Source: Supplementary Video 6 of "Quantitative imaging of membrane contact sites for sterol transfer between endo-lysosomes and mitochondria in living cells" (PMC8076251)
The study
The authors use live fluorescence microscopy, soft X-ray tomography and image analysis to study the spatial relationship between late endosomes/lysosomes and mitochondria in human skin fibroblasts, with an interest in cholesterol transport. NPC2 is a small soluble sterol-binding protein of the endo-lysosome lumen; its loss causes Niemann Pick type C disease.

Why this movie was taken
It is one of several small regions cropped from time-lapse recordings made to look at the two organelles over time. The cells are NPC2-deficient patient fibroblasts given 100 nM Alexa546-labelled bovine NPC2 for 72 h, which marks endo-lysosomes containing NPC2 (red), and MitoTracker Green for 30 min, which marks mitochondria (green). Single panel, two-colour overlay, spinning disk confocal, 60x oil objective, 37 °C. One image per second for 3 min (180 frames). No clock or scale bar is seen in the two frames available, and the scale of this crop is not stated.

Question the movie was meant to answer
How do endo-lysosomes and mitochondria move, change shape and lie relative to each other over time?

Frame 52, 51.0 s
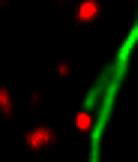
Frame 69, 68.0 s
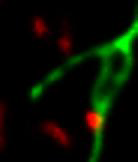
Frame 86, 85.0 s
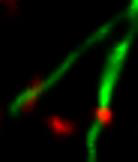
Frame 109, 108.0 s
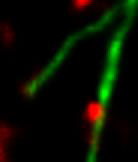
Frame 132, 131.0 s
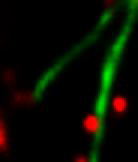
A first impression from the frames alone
Sharp MitoTracker step persists at the endo-lysosome and follows it, as if matrix were compartmentalised. Seen: from 85 s a bright, thick segment has abrupt ends, with thin dim mitochondrion above and below. Its lower end coincides with the endo-lysosome for tens of seconds and shifts down with it to about 116 s, after which it becomes a gradual taper. Established knowledge: soluble matrix proteins usually spread quickly within a continuous matrix, although MitoTracker Green is partly bound and a thicker tubule is naturally brighter. Inference: the vesicle could mark or sustain a constriction or inner-membrane barrier, or simply sit where a zippered second arm ends. Boundary and vesicle moving together is the unexpected part.

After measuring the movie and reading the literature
Bright mitochondrial segment is two tubules lying together
In one recorded event, a bright stretch of mitochondrion that seems to stop at a lysosome appears when a side branch folds down against its parent tubule, so two tubules are seen as one and no internal barrier is needed to explain it.

What cannot be tested comes first: with no photoactivation, FRAP or membrane marker, matrix continuity was not measured, and fusion cannot be told from close contact. Everything below concerns one event in one cell.

The question was whether an endo-lysosome marks a barrier inside a mitochondrion, because bright MitoTracker signal stops abruptly there. The step is real; the barrier is not supported.

From 82 to 112 s the parent carries a bright segment that drops almost threefold at y = 105 +/- 2.5 (31 frames). It is wider than the tubule below, 10-11.5 px against 7.5-8, and its edge lies 10-14 px from the vesicle centre.

Its history accounts for most of it. At about 23 s a side branch extends with the vesicle beyond its tip, then swings beside the parent. At 72-80 s two strands are resolved in 43 of 54 profiles through the future bright region; at 82-91 s one in 60 of 60, with the tubule below always single. The frames show a loop open at 80, closing at 81 and gone by 83. With the arms apart, the upper signal was already 2.17 times that below; after closure it is 2.85.

That extra 30% goes against simple overlap. Over the larger upper region green is nearly unchanged (230,400 before, 226,200 after), while its top loses and its lower part gains. So signal was probably redistributed downward from the bright junction; the mechanism is untested.

Joint movement is modest. Positions correlate weakly (r = 0.41; frame-to-frame 0.24) with no shared steady drift over 82-112 s. No circular shift matched that r, so a weak link stands. A brief common shift occurs at 108-112 s; then the vesicle steps sideways, the edge softens and the brightest zone moves up without it. A vesicle staying near the hidden tip would explain the link, but tip tracking failed during closure, so this is inference.

In 1 of 4 other movies, Video 9, a tubule gains a sharp-ended bright stretch that opens into a Y, its edge at least 10 px from the tracked vesicle. The automatic track there is poor and saturated, so this is supporting, by-eye evidence only.

The source reports the branching and vesicle at the tip; its montage shows two strands and, by eye, ends before the step. Figs 8, 9 and S8 do not plot it. Tubule extension then fusion (PMC7478960) and overlap ambiguity (PMC3486901) are known. What is left is one branch folding back onto its parent beside a vesicle. As evidence for matrix compartments, the case should be dropped.

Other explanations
1. Matrix compartment or inner-membrane barrier at the vesicle, about 3%. For: sharp step for about 30 s, weak position correlation. Against: the second strand explains most of the step; it lies 10-14 px from the vesicle centre; the upper end is also abrupt with no vesicle marking it. Not excluded without photoactivation.
2. Vesicle-linked constriction as an addition, about 10%. For: green at the vesicle (640-760 at y=114-120) is below that further down (900-1150 at y=126-132), 82-103 s. Against: similar dimming beyond the upper end (388-580 at y=30); focus, processing or JPEG colour compression could do it.
3. One thicker tubule after true lateral fusion, about 20% as a variant of the favoured account; width and brightness cannot separate it.
4. Pure display artefact (drift, saturation, splice), under 3%.
5. Vesicle near the step by chance, about 25%: frame-to-frame r only 0.24-0.28, but it had been near the tip from about 25 s.

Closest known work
Nearest: PMC8076251 (source, opened): same branch and vesicle at its tip; left over is only that the branch closes onto the parent and makes the bright step.
PMC7478960 (opened, passages): KIF5B-driven mitochondrial dynamic tubulation; thin tubules are pulled out and then fuse. Same: side-tubule extension and merging. Differs: ER and nucleoids, no lysosome at the tip in the passages read.
PMC3486901 (opened, passages): tip-to-side fusion dominates, side-to-side appears rare, and optical overlay of organelles gives false connections. Same: overlap ambiguity. Differs: no lysosomes in the passages read.
PMC8429648 (opened, passages): ER recruits lysosomes to mitochondrial division sites via ORP1L. Differs: no division and no ER marker here.
PMC10783438 (abstract only): mitochondrial membrane diffusion barriers in budding yeast; different system.
PMC5670236 (abstract only): SIM of lysosome-mitochondrion interactions.

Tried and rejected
The parent-ridge trace jumped between strands before about 82 s, so row sums and strand counts replaced it. The first vesicle track was lost before about 63 s and a second run failed; a check worked. Boundary fits at 113-125 s are mostly unreliable (widths up to 20 px, limits hit) and unused. A single-tubule reference from the outer branch (680-974) assumes a 45-degree tilt. Three strands before closure occur only in some rows 55-75. Video 9 automatic measure: boundary y 149.9 +/- 4.2, gap to the tracked vesicle 10-49 px, r=-0.26, n=26; the vesicle track jumps between objects, the green is saturated (peak about 250) and only 0.22 of rows below the boundary show two strands at 133-158 s (0.51 from 146 s), so only the smallest gap and the visible Y are used, not r or the mean gap. It does not show two tubules before the Y opens. Literature search on matrix barriers gave nothing closer.

